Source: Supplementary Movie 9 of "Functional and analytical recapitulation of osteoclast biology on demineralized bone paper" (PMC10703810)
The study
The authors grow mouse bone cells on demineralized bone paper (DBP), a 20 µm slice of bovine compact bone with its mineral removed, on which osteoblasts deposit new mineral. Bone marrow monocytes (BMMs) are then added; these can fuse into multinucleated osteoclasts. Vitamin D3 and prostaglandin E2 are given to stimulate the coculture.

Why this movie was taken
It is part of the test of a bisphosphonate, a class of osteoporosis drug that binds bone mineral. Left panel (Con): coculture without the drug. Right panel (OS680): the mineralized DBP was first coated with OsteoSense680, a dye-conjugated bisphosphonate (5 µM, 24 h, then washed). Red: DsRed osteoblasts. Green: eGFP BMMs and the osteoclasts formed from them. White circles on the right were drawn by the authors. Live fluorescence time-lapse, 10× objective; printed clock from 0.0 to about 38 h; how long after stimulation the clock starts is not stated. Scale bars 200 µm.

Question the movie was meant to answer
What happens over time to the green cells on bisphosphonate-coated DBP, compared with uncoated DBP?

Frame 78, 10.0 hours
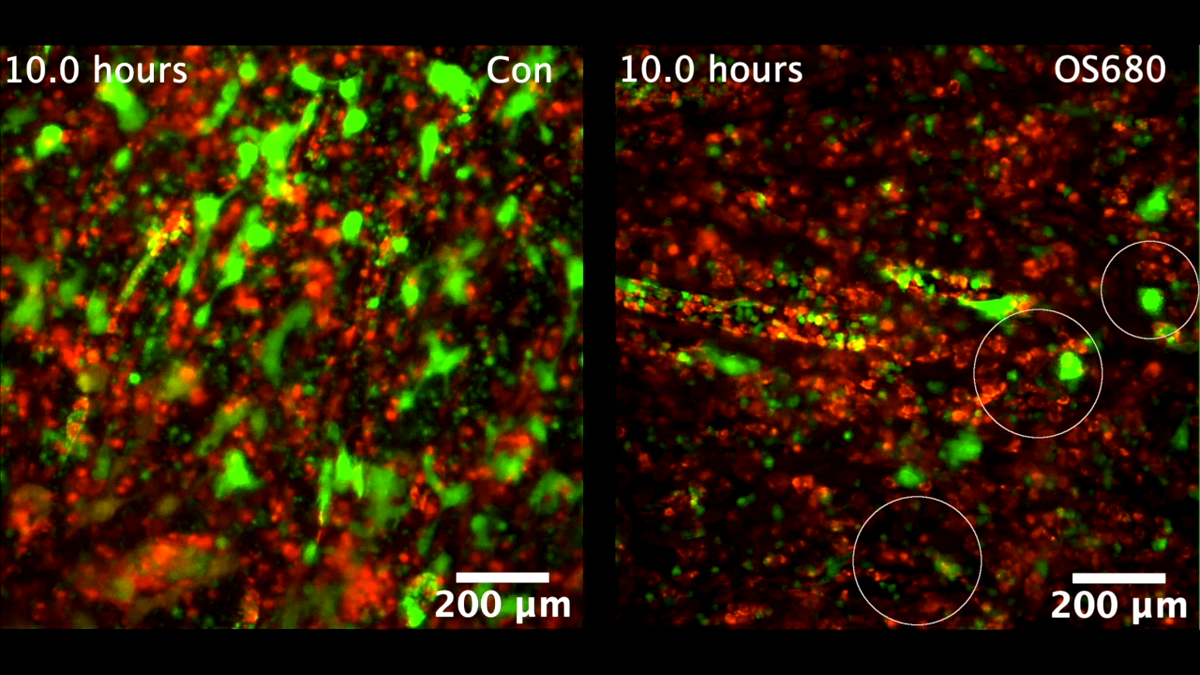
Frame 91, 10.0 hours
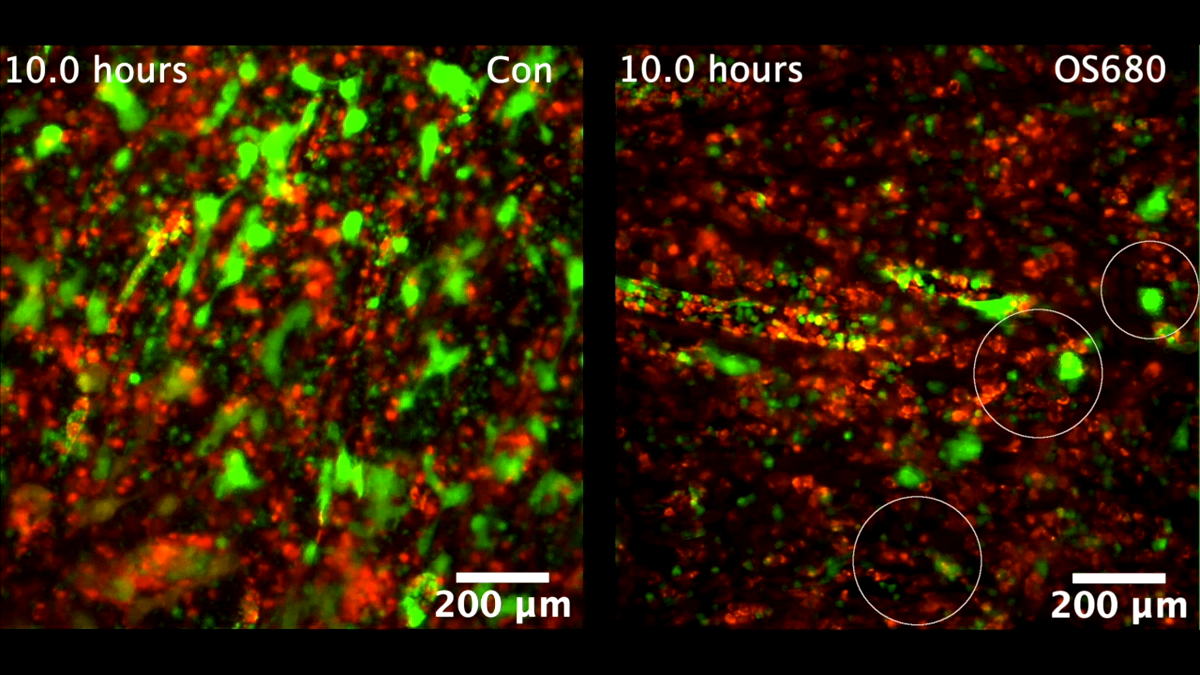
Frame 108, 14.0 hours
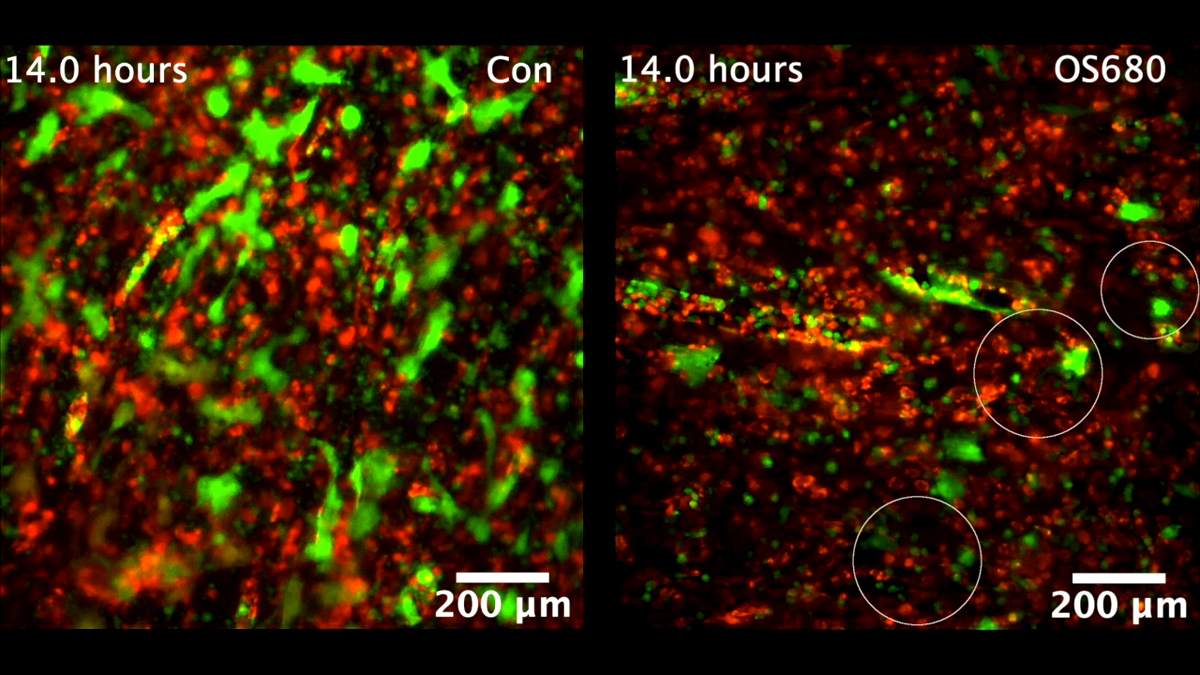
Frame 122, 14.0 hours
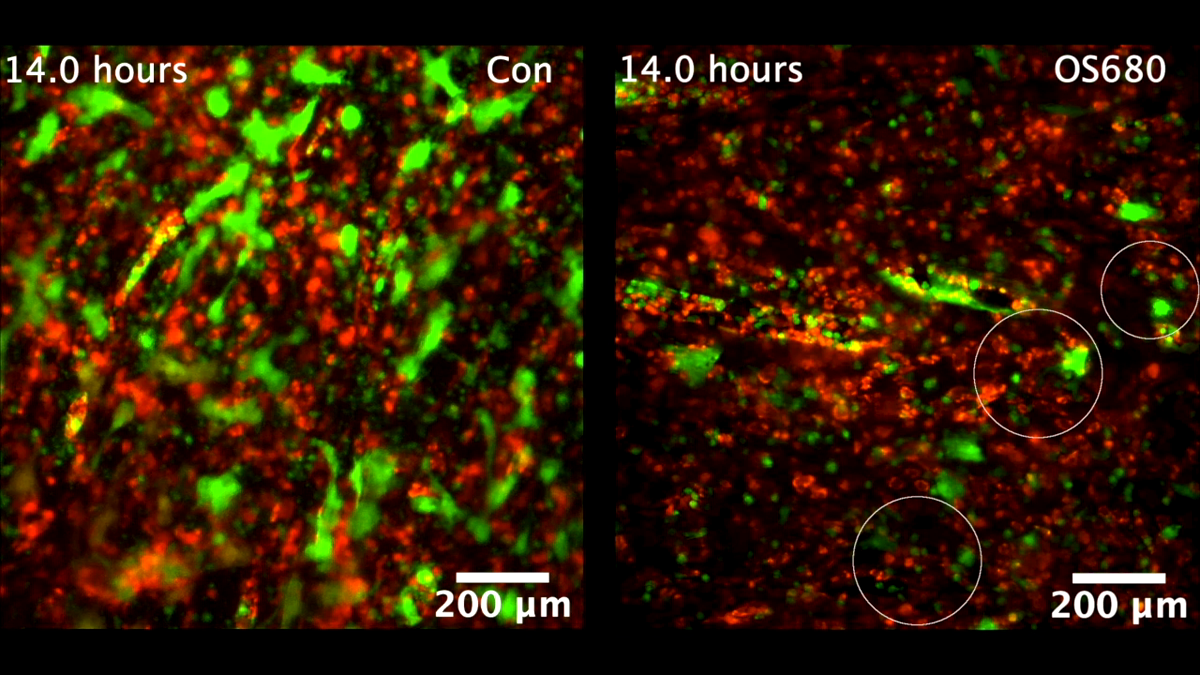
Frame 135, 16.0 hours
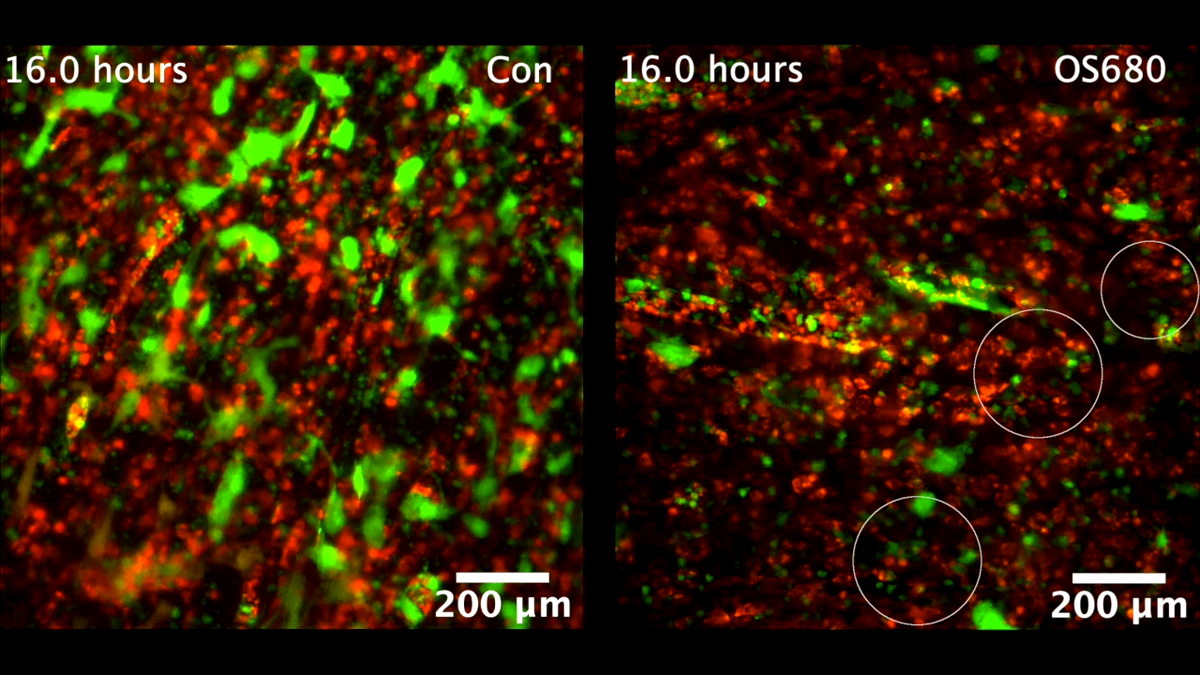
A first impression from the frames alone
A drug-exposed osteoclast rounds, crawls and regains protrusions, then is lost within one two-hour step. Seen: the cell retracts its arms by 6 h, is compact at 8 h, shifts by 10 h, is bright and jagged at 14 h, and only small eGFP specks remain at 16 h. Established: block of prenylation by nitrogen-containing bisphosphonates should disable small GTPases, so gradual loss of spreading would be expected before death. Inference: renewed protrusion just before loss suggests a late threshold event (caspase activation, membrane rupture or detachment), or that the jagged outline was already apoptotic blebbing. These predict different drug mechanisms.

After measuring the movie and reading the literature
Drug-exposed bone-eating cell rounds, shifts, then vanishes
On bone coated with an osteoporosis drug, a bone-eating cell pulls in its arms, stays compact and shifts for about eight hours, looks slightly jagged at 14 h and is gone at 16 h; a companion movie with a death marker shows dying cells doing much the same with the drug and without it, so neither recovery nor a drug-specific ending is needed.

Untested first: the Movie 9 cell carries no caspase, actin or membrane dye, so why it died and what its jagged edge was are inferred.

The observation holds for one cell. The coated panel has 20 distinct images, two hours apart. The middle osteoclast has arms until 4 h, is drawn in at 6 h, compact at 8-12 h, shifts by 54, 22 and 39 µm, is mildly irregular at 14 h (circularity 0.85 to 0.71) and is absent at 16 h. Drift, focus and neighbours are steady, and nothing bright lies within 100 µm. "Regains protrusions" is generous, since the outline stays far from the earlier spread shape and over half its pixels are saturated. All 3 of the authors' circled cells vanish in one step; only 1 of 3 is jagged beforehand.

Movie 10 comes close to the dense caspase imaging the first reader asked for. On coated bone, cells A and B collapse into bright bodies while caspase signal climbs beyond bleed-through. A becomes irregular (0.81 to 0.46) when strongly caspase-positive. Of 15 automatic caspase tracks, 6 clearly lose their red within 20 minutes while dye remains, B does so partly, and 4 show no red drop above 30%. So a shifting, jagged cell just before loss is compatible with one already dying, the first reader's second alternative; loss of the cytoplasm is a later event, lysis or detachment.

Measurements against this reading: the Movie 9 cell stays compact 6-8 h or more, longer than any of these (about 0.7-3.5 h); Fig. 7D(iii) takes about 40 minutes; and A's dye area also falls, 778 to 289 px, at its red loss. A live phase after rounding is therefore not excluded.

The drug-mechanism inference fails. Both untreated caspase tracks in Movie 10 (2 of 2) show lobed outlines and abrupt red loss, and 1 of 3 Movie 5 candidates, without drug, rounds and vanishes in one step. The shape sequence therefore cannot tell drug mechanisms apart. OS680's anti-prenylation activity was questioned in review and not assayed. Loss rates cannot be compared with the crowded control panel.

The source already reports rapid shrinkage and disappearance and shows a similar cell in Fig. 7D(ii) and caspase outlasting red in Fig. 7D(iii). The nearest other paper, on fixed rabbit osteoclasts, shows rounding, retraction and blebs. What is left is timing: a caspase-positive phase and then sudden loss of cytosol, resembling caspase-3/gasdermin E lysis in macrophages. It is a lead, untested for rupture.

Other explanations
1. Live actin-driven re-protrusion and crawling, then a threshold event: about 12%. For: real 22-54 µm steps; compact phase longer than in Movie 10. Against: caspase-positive cells also shift and deform; the 14 h change is small; 1 of 3 circled cells shows it.
2. Detachment rather than lysis as the last step (compatible with apoptosis): about 40%. For: 2 of 3 circled cells vanish in the same step; supplement says "disappearing from the surface"; A's dye area shrinks with the red. Against: dye-labelled remnants stay in 6 OS680 and 2 untreated cells.
3. Crawling off or out of focus: about 6%. For: no z-stack; one Movie 5 candidate did move off. Against: nothing bright within 100 µm, focus and neighbours steady.
4. Fission: about 5%. Reported for controls here (Fig. 7D(i)). Against: no set of bright daughters; green sum falls about 60%.
5. Drug-specific ending: not supported. The same sequence is seen in 2 of 2 untreated caspase tracks and 1 of 3 Movie 5 candidates.
6. Drift, splice, bleaching: excluded as cause by checks (the 20 h image is shifted by about 8,14 px and brighter, after the loss).

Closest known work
PMC10703810 (source, opened): same sequence, same disappearance, and caspase puncta outlasting red in Fig. 7D(iii). Left over: the late jagged image, and timing counted over several cells.
PMC2688211 (opened, passages), nearest other: fixed rabbit osteoclasts on ivory; clodronate gives rounded blebbed cells, alendronate gives retracted cells with long processes and under 5% blebbed. Same retraction, rounding and blebs; no timing within one cell.
PMC4770141 (opened, passages): medaka osteoclasts less extended and more compacted after bisphosphonate; cites Benford 2001 on bisphosphonate-induced caspase-3 in osteoclasts (not opened).
PMC7938889 (opened, passages): fission distinguished from laser-induced apoptosis in vivo; none detected after clodronate.
PMC6797504 (opened, passages): caspase-3/gasdermin E secondary necrosis in mouse macrophages with chemotherapy; same lineage, not osteoclasts.

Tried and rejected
The first loss search in Movie 10 returned 0 and missed visible cell A: void. The second caught the middle cell and A but missed B and C: 5/77 object-steps (OS680) and 1/361 (Con) in Movie 9, 2/377 and 0/140 in Movie 10, 3/280 in Movie 5. Random sites read as lost 44% of the time in Con against 84% in OS680, so crowding hides losses and rates cannot be compared; the linking test (3/85 against 2/418 at 100 µm) is biased alike. The single Con candidate is a dim cell that fades or moves among neighbours, not a rounded cell. Cell C is not counted: a red neighbour confuses it. The hint in my first draft that the lytic ending belongs to drug-exposed cells was dropped after the untreated tracks showed it. Some later values in the automatic tracks mix neighbouring cells; the track at (422, 937) was too crowded to judge. Prenylation, GTPase activity, actin and membrane integrity cannot be tested in these movies.

